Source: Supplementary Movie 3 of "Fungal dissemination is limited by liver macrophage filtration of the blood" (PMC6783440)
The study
The authors inject fungi into the blood of living, anaesthetised mice, film the exposed liver by intravital microscopy, and test how liver-resident macrophages (Kupffer cells), complement proteins and their receptors affect what happens to the fungi.

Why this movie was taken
It is part of the test of complement component C3. The mouse is a C3 knockout (label "C3 KO mice"); there is no wild-type panel in this file. Green is GFP made by the yeast Cryptococcus neoformans (strain H99), injected into the tail vein (100 million cells in the methods). Vessels and Kupffer cells are not described as labelled in this movie. Single panel, superficial liver, 20× objective. The printed clock runs from about 1 min 24 s to 6 min 07 s over 473 frames, so about 0.6 s per frame (the methods say 1 frame per second); that its zero is the injection is likely but not stated. Scale bar 20 µm.

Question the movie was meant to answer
How do circulating yeast cells behave in the liver of a mouse lacking C3?

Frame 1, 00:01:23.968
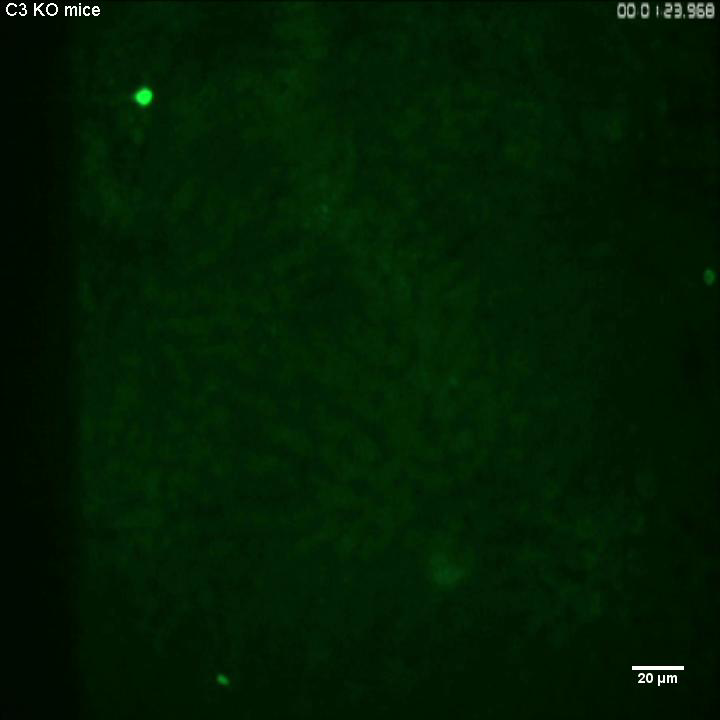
The liver sinusoids are narrow, slow-flow capillaries between plates of hepatocytes, and Kupffer cells sit inside them with their surfaces exposed to passing blood. In normal mice, these macrophages catch many blood-borne microbes. Complement often helps: C3 is cleaved on the microbe and its fragments bind covalently, giving receptors something to grip, such as CRIg for C3b (PMC8660815) and CR3 for iC3b (PMC9005620). *Cryptococcus* may depend on this especially, because its polysaccharide capsule masks much of the cell wall from direct recognition. This mouse makes no C3, so the experiment asks whether yeast still stop in the sinusoids or pass through with the blood.

At this point, probably over a minute after injection, the liver holds few visible yeast: one bright GFP-expressing cell about 6 µm across, the size expected of a single yeast body (the capsule is not labelled), and a diffuse glow that is probably a yeast below the focal plane. Two dimmer signals near the tissue margins could be yeast or something else. The weak background, probably hepatocyte autofluorescence, only hints at the tissue, so neither sinusoid walls nor Kupffer cells can be identified. One frame cannot separate a captured yeast from one in transit, or from one wedged: sinusoids averaged only 4.3–4.5 µm across in one intravital study of older mice (PMC3932198). How long each cell stays put will be the useful evidence.

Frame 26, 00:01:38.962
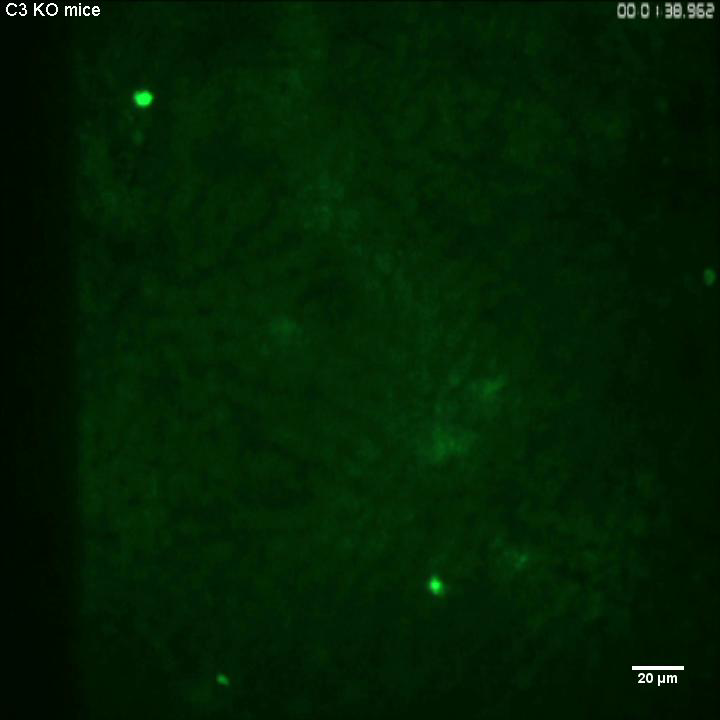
Two fates are now visible in the C3-deficient liver: some yeast travel through the sinusoids while others stay put. Two bright yeast crossed the tissue on separate routes, advancing about 9–11 µm/s along their winding paths. That is probably well below red-cell speed, so these yeast likely squeezed along or touched the walls. Their stretched outlines largely reflect movement during exposure. Both blurred at the end of their runs, so they probably passed deeper; one of the diffuse patches now present lies on the path of one of them, and the others are probably different yeast below focus.

The original bright yeast held position for all 15 s, as did the two dim signals of uncertain identity. Another yeast came into focus within 0.6 s, about 5 µm from the earlier glow, then stayed, which supports reading that glow as a deep yeast. So lacking C3 does not abolish stopping, but wedging or C3-independent binding could explain it, and Kupffer-cell capture is not shown.

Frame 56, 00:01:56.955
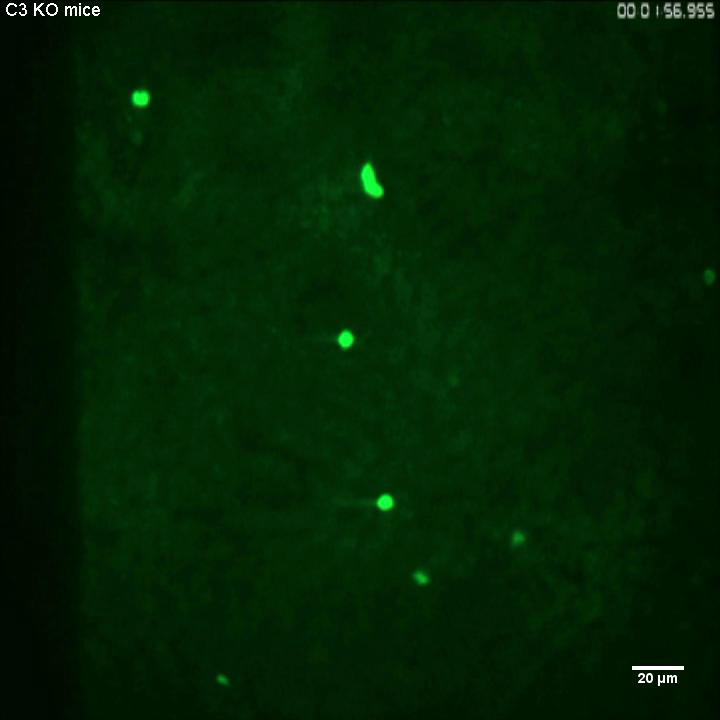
Yeast keep arriving and stopping in the C3-deficient sinusoids, but at least one hold looks weak. One bright yeast rose into focus, ran about 47 µm at roughly 9 µm/s and stopped by 1:44.960, its last steps taking little more than a second, as jamming at a narrow point or sudden adhesion would produce; it did not move for the next 12 s. A second drifted about 8 µm at some 4 µm/s, stopped by 1:53.957 and was still there 3 s later. A third, dimmer cell settled by about 1:55 after shifting back and forth over a few micrometres. The matching sideways tails on the two bright cells look like scan artefact, not drag trails.

The yeast that came into focus earlier held for about 31 s, then shifted about 6 µm and dimmed, so it was probably pushed along and slightly deeper by flow. That argues against firm anchoring or engulfment of that cell. The first bright yeast has now stayed about 33 s. Others still pass: one crossed about 47 µm from the tissue margin at 9 µm/s before sinking from focus, and the elongated newcomer is either a yeast smeared by motion or a joined pair. Whether stopping is rarer than normal needs wild-type data.

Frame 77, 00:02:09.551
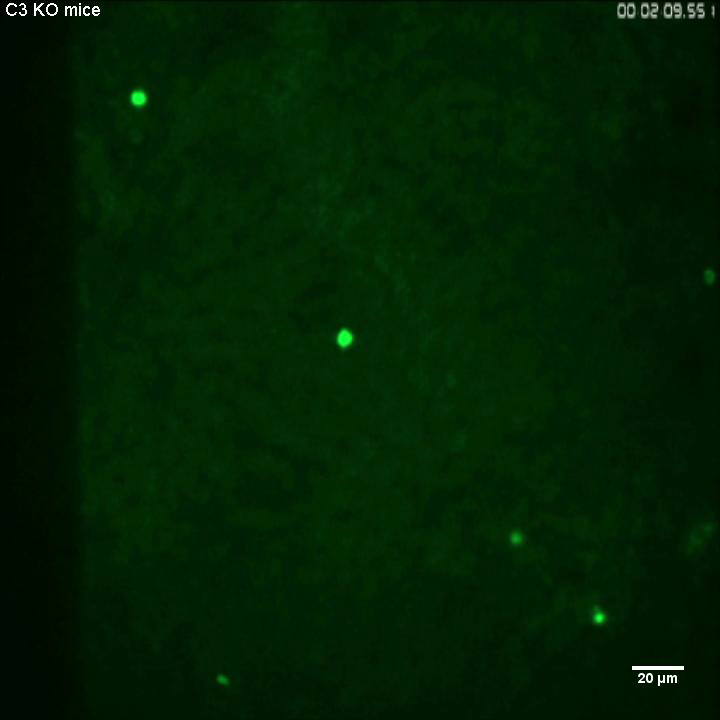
Temporary arrest is now clear in the C3-deficient liver: a yeast can stop in a sinusoid and later be released. One of the two recently stopped bright yeast held for about 10 s, was still in place at 2:03.553 and by 2:04.153 had become a curved streak, then ran on at about 30 µm/s until it left view. The dimmer neighbour had gone the same way by 1:58.755, also as a fast streak. Flow therefore overcame a weak hold or a loose wedge; firm capture by a Kupffer cell should have lasted longer. The first bright yeast, the central one and the dim recent arrival held throughout these 13 s, so some attachments or jams are stronger.

Traffic also continues. The elongated yeast moved about 28 µm in 1.8 s, roughly 16 µm/s, which favours motion smear over a joined pair. Another passed the central stationary yeast at about 12 µm/s on average, alternately fast and slow, following a bend in the vessel without stopping for long. A bright newcomer at the end is already moving at roughly 8 µm/s, so it is not arrested.

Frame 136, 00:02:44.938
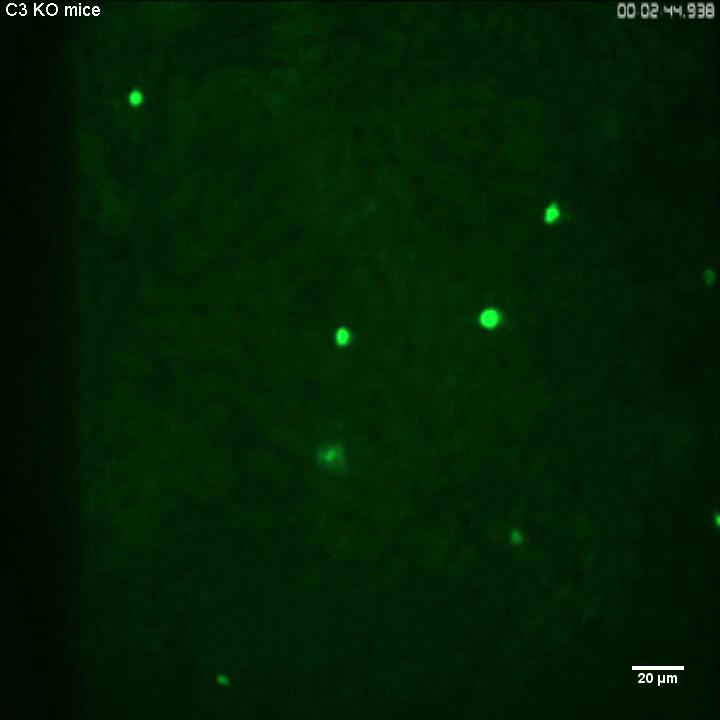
Yeast are slowly accumulating in the C3-deficient sinusoids while others still flow through. The clearest new arrest is a braking one: a yeast that had been streaking at about 25–29 µm/s near 2:28 slowed to about 10, then 3, then under 1 µm/s between 2:30 and 2:36, and has barely moved since. It reached its site by flow, not on a crawling leukocyte, and such gradual braking suits a tapering space or contacts adding up along the wall. A large bright yeast followed a similar route at about 11 µm/s and stopped by 2:44, too recently to judge.

Two more held from about 2:20: one at the tissue edge and a diffuse one, probably lodged below focus, which stayed even as another yeast swept across its site at 2:32–2:33. The bright newcomer mentioned last time had moved straight on. The first yeast has now lasted about 81 s and the central one 60 s, so retention for a minute or more does not need C3. The two dim signals at the margins have stayed exactly still while the tissue around them crept 1–2 µm, so they are probably marks in the light path, not yeast. Wedging and Kupffer-cell binding through other receptors both remain possible.

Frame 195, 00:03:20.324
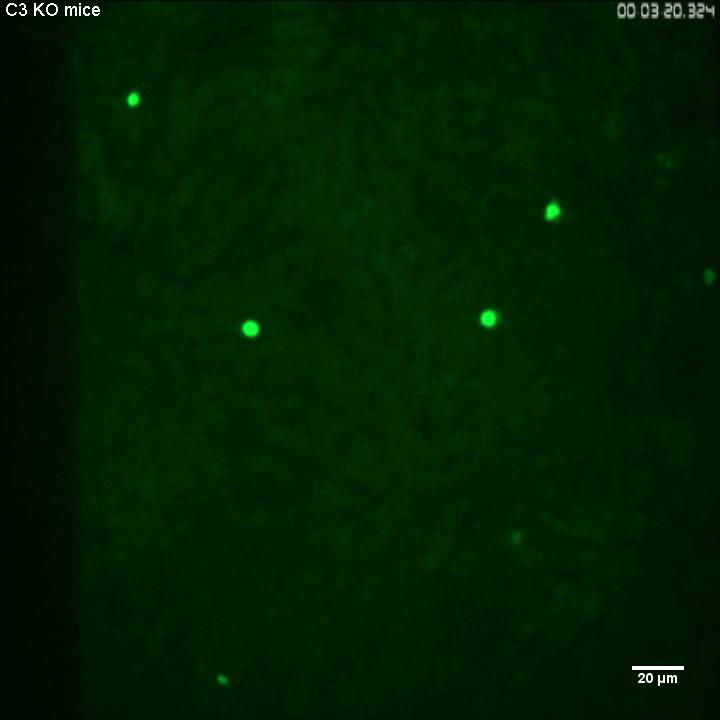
Retention in the C3-deficient sinusoids is proving reversible even after long holds, and accumulation has stalled. The central yeast, stopped since 1:45, stayed for about 84 s in all, rounding up and shifting about 1 µm by 3:08.328 while its bright neighbour did not move. At 3:09.5 it came loose, ran about 35 µm at roughly 12 µm/s and lodged again by 3:11.9, where it stayed for the next 8 s. Release, a short run and a second stop suit a wedge or a limited number of contacts better than engulfment.

The diffuse yeast that had joined the residents also let go: after about 40 s it was carried off at 2:59, at about 10–20 µm/s, blurring deeper as it went. The yeast at the tissue edge left view at about 2:46. Four others held throughout: the first yeast, the one that had braked, the large one, now in place for 36 s, and a dim resident that faded in place, perhaps sinking from focus. A faint arrival, visible by about 2:56, is probably another deep yeast. One streak at 2:50.935 and a deep one near 3:09 show that blood still delivers yeast.

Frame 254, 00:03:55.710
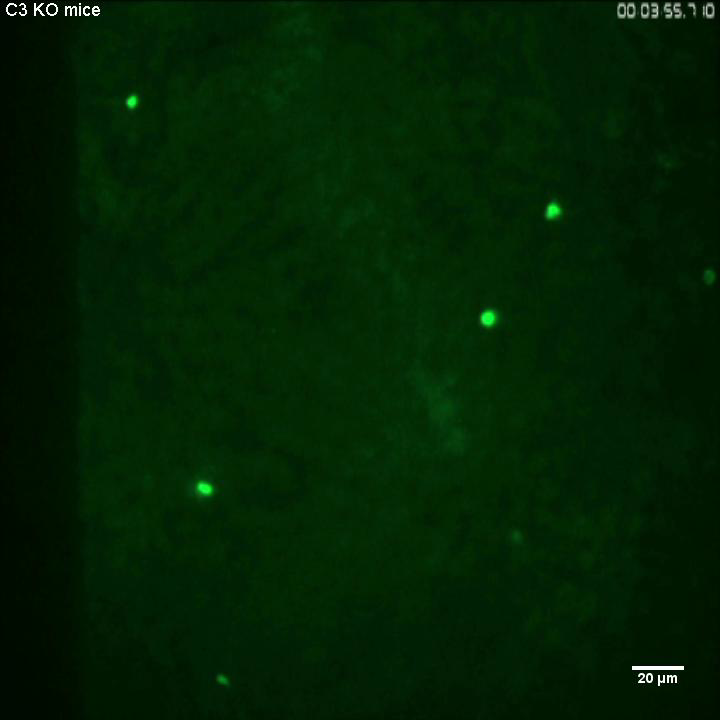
Flow keeps loosening some yeast in the C3-deficient sinusoids while a small set stays fixed, so there is still little net accumulation. The bright yeast that had relodged held for about 12.5 s, then slid free at about 3:25. It moved off at roughly 17–25 µm/s toward the tissue margin, dimming as it sank, and was out of focus by 3:27. The same cell therefore let go twice within about 16 s, its second hold far shorter than its first of 84 s, as expected when how long a yeast stays depends on the local fit or the number of contacts.

Four residents hold throughout, the large one now for about 71 s and the first yeast for about 2.5 min. The first yeast shifted about 1 µm while the others stayed still, suggesting slight play in its hold.

Delivery looks sparse: one faint yeast just beyond the bright tissue lingered for about 9 s and then moved on by 3:38. From 3:52 a bright yeast came through, slowing from about 20 to 5 µm/s by 3:55.710 but not yet stopped, with a diffuse streak that is probably another yeast moving below focus. Few new stops could reflect few arrivals as much as poor capture.

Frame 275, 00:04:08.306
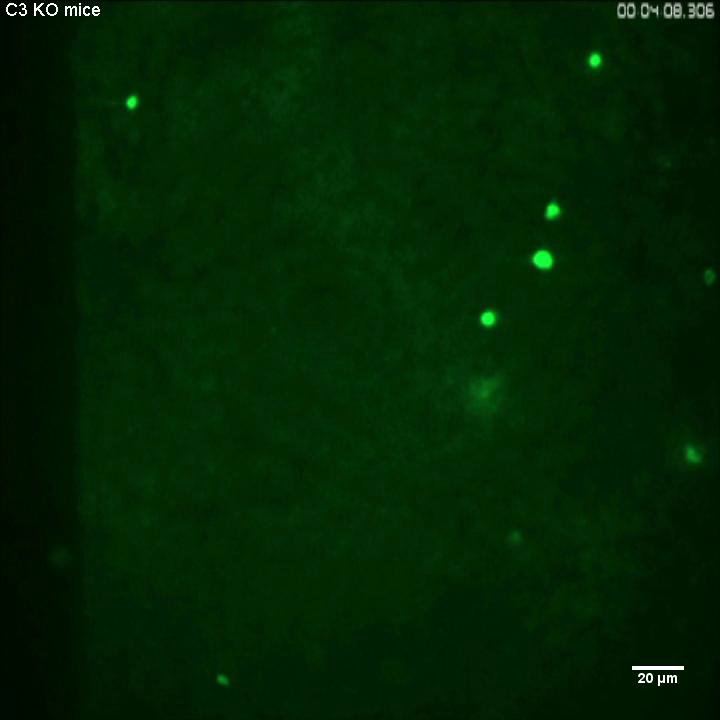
In the C3-deficient sinusoids, yeast are now being slowed as well as stopped. Traffic picks up again, weakening the idea that delivery had dwindled. One bright yeast, the diffuse streak seen earlier coming into focus, advanced at mostly 4–9 µm/s, threaded between two residents without displacing them, then slowed to about 3 µm/s. It was still creeping at the end, so it is delayed rather than captured. Repeated wall contact or squeezing in a narrow channel fits; a crawling leukocyte would normally be much slower.

A second yeast entered at about 4–6 µm/s and stopped by 4:05.906, holding for 2.4 s so far. A stop from so low a speed needs little force: tapering space, a few contacts or Kupffer-cell binding could all do it. Two others drifted through, one near the tissue edge at roughly 3 µm/s and a deeper one at roughly 12 µm/s. The bright yeast present at 3:55.710 blurred within 1.8 s as it moved slowly on, so it probably went deeper.

All four resident yeast held, the longest for about 2 min 44 s, so durable retention and slow passage coexist without C3.

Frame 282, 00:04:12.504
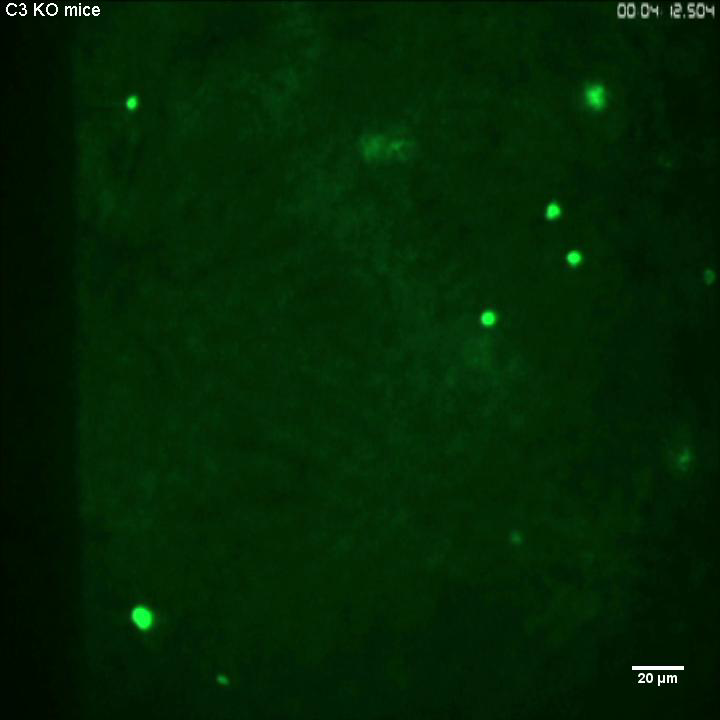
Arrest is again proving reversible in the C3-deficient liver. The yeast that had stopped at 4:05.906 held for about 5 s, then began moving by about 4:10.7. It travelled about 14 µm in 1.8 s (roughly 8 µm/s), blurring at the end as it probably passed deeper. Release this soon fits a brief jam or a few weak contacts, and weakens Kupffer-cell capture for this cell at that site.

The creeping yeast has almost stopped. It advanced about 12 µm, slowing from nearly 4 to under 2 µm/s, so friction with the wall or very slow local flow is winning.

A new yeast rose into focus near the tissue edge at about 10–14 µm/s, turned, probably at a bend or branch, and slowed to about 7 µm/s without stopping. The two earlier drifters have dimmed and nearly halted: the one near the tissue edge moved only about 3 µm in 4 s, and the deeper one faded while almost still, so both may be lodging below focus. Another deep yeast passes at up to about 20 µm/s.

All four resident yeast held, the longest now for 2 min 49 s. Whether any of the slowed cells will stay is not yet known.

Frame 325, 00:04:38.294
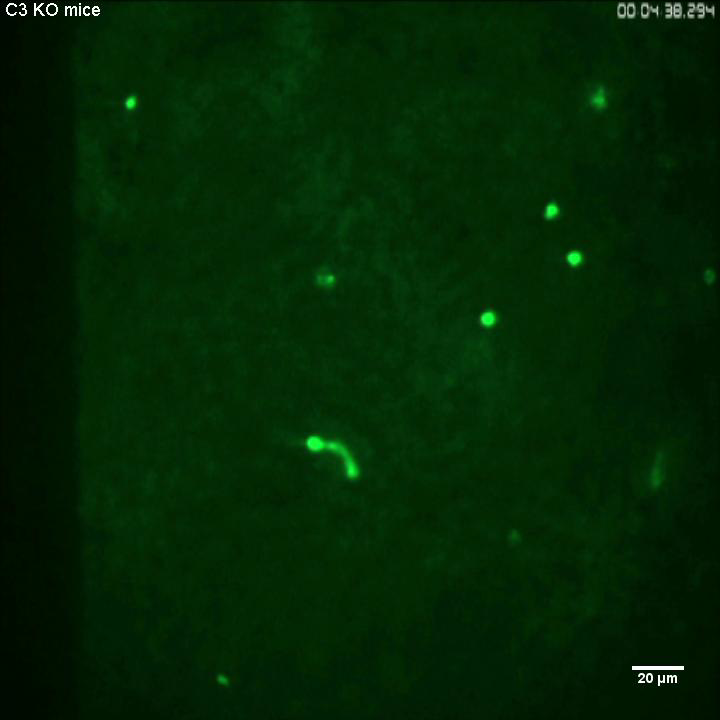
Slow movement turns into retention in the C3-deficient sinusoids. The creeping yeast came to rest near 4:13 and has not moved for 25 s. The yeast released at 4:10.7 also lodged again, about 15 µm from its first stop and deeper, and is still there. Slow cells seem to stop readily, but by wedging or by binding is not shown.

A bright yeast rushed in at over 20 µm/s and stopped by 4:32.3, where it remains. A deep yeast glowing nearby at 4:29.9 is a different cell, which moved off in another direction. One deep yeast swept across the held cell's site at 4:35–4:36. The curved tail now beside the held cell, about 20 µm long, is a second passing yeast, seen approaching one frame earlier, at roughly 30 µm/s; a hypha could not grow this fast. Neither passage has moved the held cell, so it may leave room in its vessel, unless the others ran in a sinusoid above or below.

Another deep yeast stopped by 4:37.1. The one near the tissue edge that had barely moved for about 20 s slipped free from 4:36, covering 12 µm at 7–12 µm/s. The bright yeast lower at the edge moved on at about 6 µm/s and blurred by 4:17. The first yeast has now stayed about 3 min 14 s.

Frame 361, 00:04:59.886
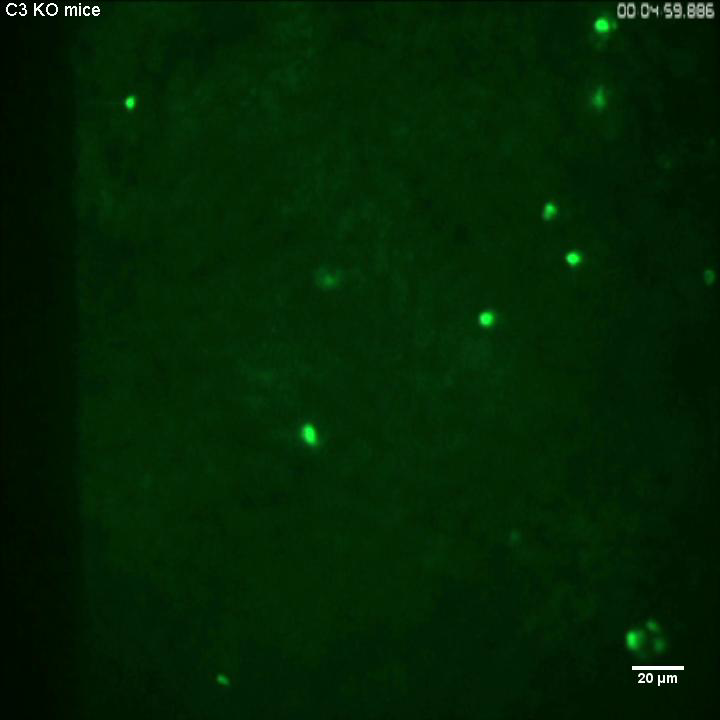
Another hold in the C3-deficient sinusoids proves fairly durable before it shifts. The yeast lodged by 4:32.3 stayed put until about 4:59, about 27 s. The cell that made the curved tail emerged on its far side within 0.6 s and faded by 4:40, so it was a passer-by that left the held yeast in place. By 4:59.886 the held yeast had moved about 4 µm and looked elongated, as if flow had begun to work it loose, although its release is not yet seen. Another yeast shot past the first, longest-held yeast at 4:47–4:49, at about 30 µm/s and within roughly 6 µm, without shifting it, so that hold also withstands nearby flow.

A new yeast stopped near the tissue edge by 4:48.5 and has held for about 11 s. Another rose into focus from 4:52.7, held until about 4:56, then moved about 21 µm at roughly 6 µm/s. Its signal has now become three spots across some 15 µm. Only one cell arrived and its total brightness barely changed, so this is most likely a single yeast blurred by defocus as it sank, not several yeast or a macrophage full of them.

The first yeast has now held for about 3 min 36 s.

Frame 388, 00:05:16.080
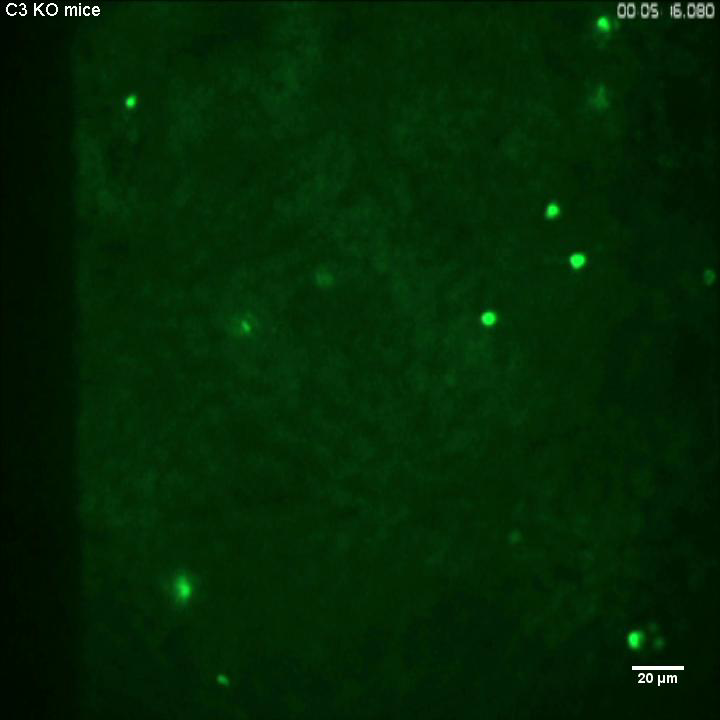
Flow finished freeing the elongated yeast, so its hold of about 27 s in the C3-deficient sinusoids was reversible. It moved about 11 µm by 5:02.3 (near 5 µm/s), then ran about 37 µm at roughly 20 µm/s and relodged by about 5:04.4, slightly deeper, where it has now held for about 11 s. Release, a quick run and a second stop fit jamming or weak contacts better than engulfment.

A second yeast, if correctly matched, passed within 20 µm of the vacated site and travelled a different way, at about 8 then 13 µm/s, probably along another branch. It dipped out of focus before reappearing, too recently to call stopped. A deep, smeared yeast ran up to a bright resident near the centre at 5:04–5:06 and was lost within seconds, leaving the resident in place.

The three-spot signal stayed fixed for 16 s. Its spots spread into a ring near 5:11 and then closed up into one bright spot as focus shifted, as expected of one yeast lying out of focus, so a single held cell remains likeliest. The first yeast has now held for about 3 min 52 s.

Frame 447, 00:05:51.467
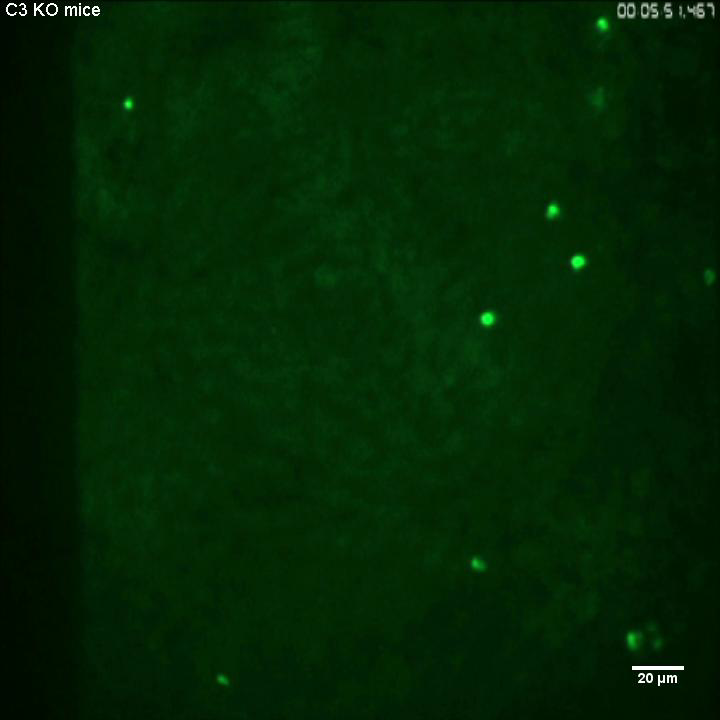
Even a hold of nearly four minutes fails in the C3-deficient liver. The dim resident that had settled at about 1:55 stayed until 5:44.9, about 3 min 50 s. It then brightened as it rose toward focus, slid about 22 µm along a curved path at roughly 6 µm/s, and stopped again by 5:49.1. This shows that it was a free yeast sitting deep and still in a sinusoid, not one locked inside a fixed macrophage. The recently relodged yeast also let go again, at about 5:20 after some 15 s, streaking off as it blurred; the other blurred yeast faded while moving.

Blood still delivers yeast: one ran through at 5:25–5:27, and one moved along the tissue margin at 5:39–5:42 and was lost. At 5:48–5:50 another shot past the cell with the three-spot signal without carrying it off, so the held cell may not have filled its vessel, unless the passer ran at another depth.

The other residents stayed, the first yeast for about 4 min 27 s. One near the centre rocked by about 2 µm and back at about 5:30. The dimming of the brightest of the three spots follows a focus shift, so it shows neither killing nor engulfment.

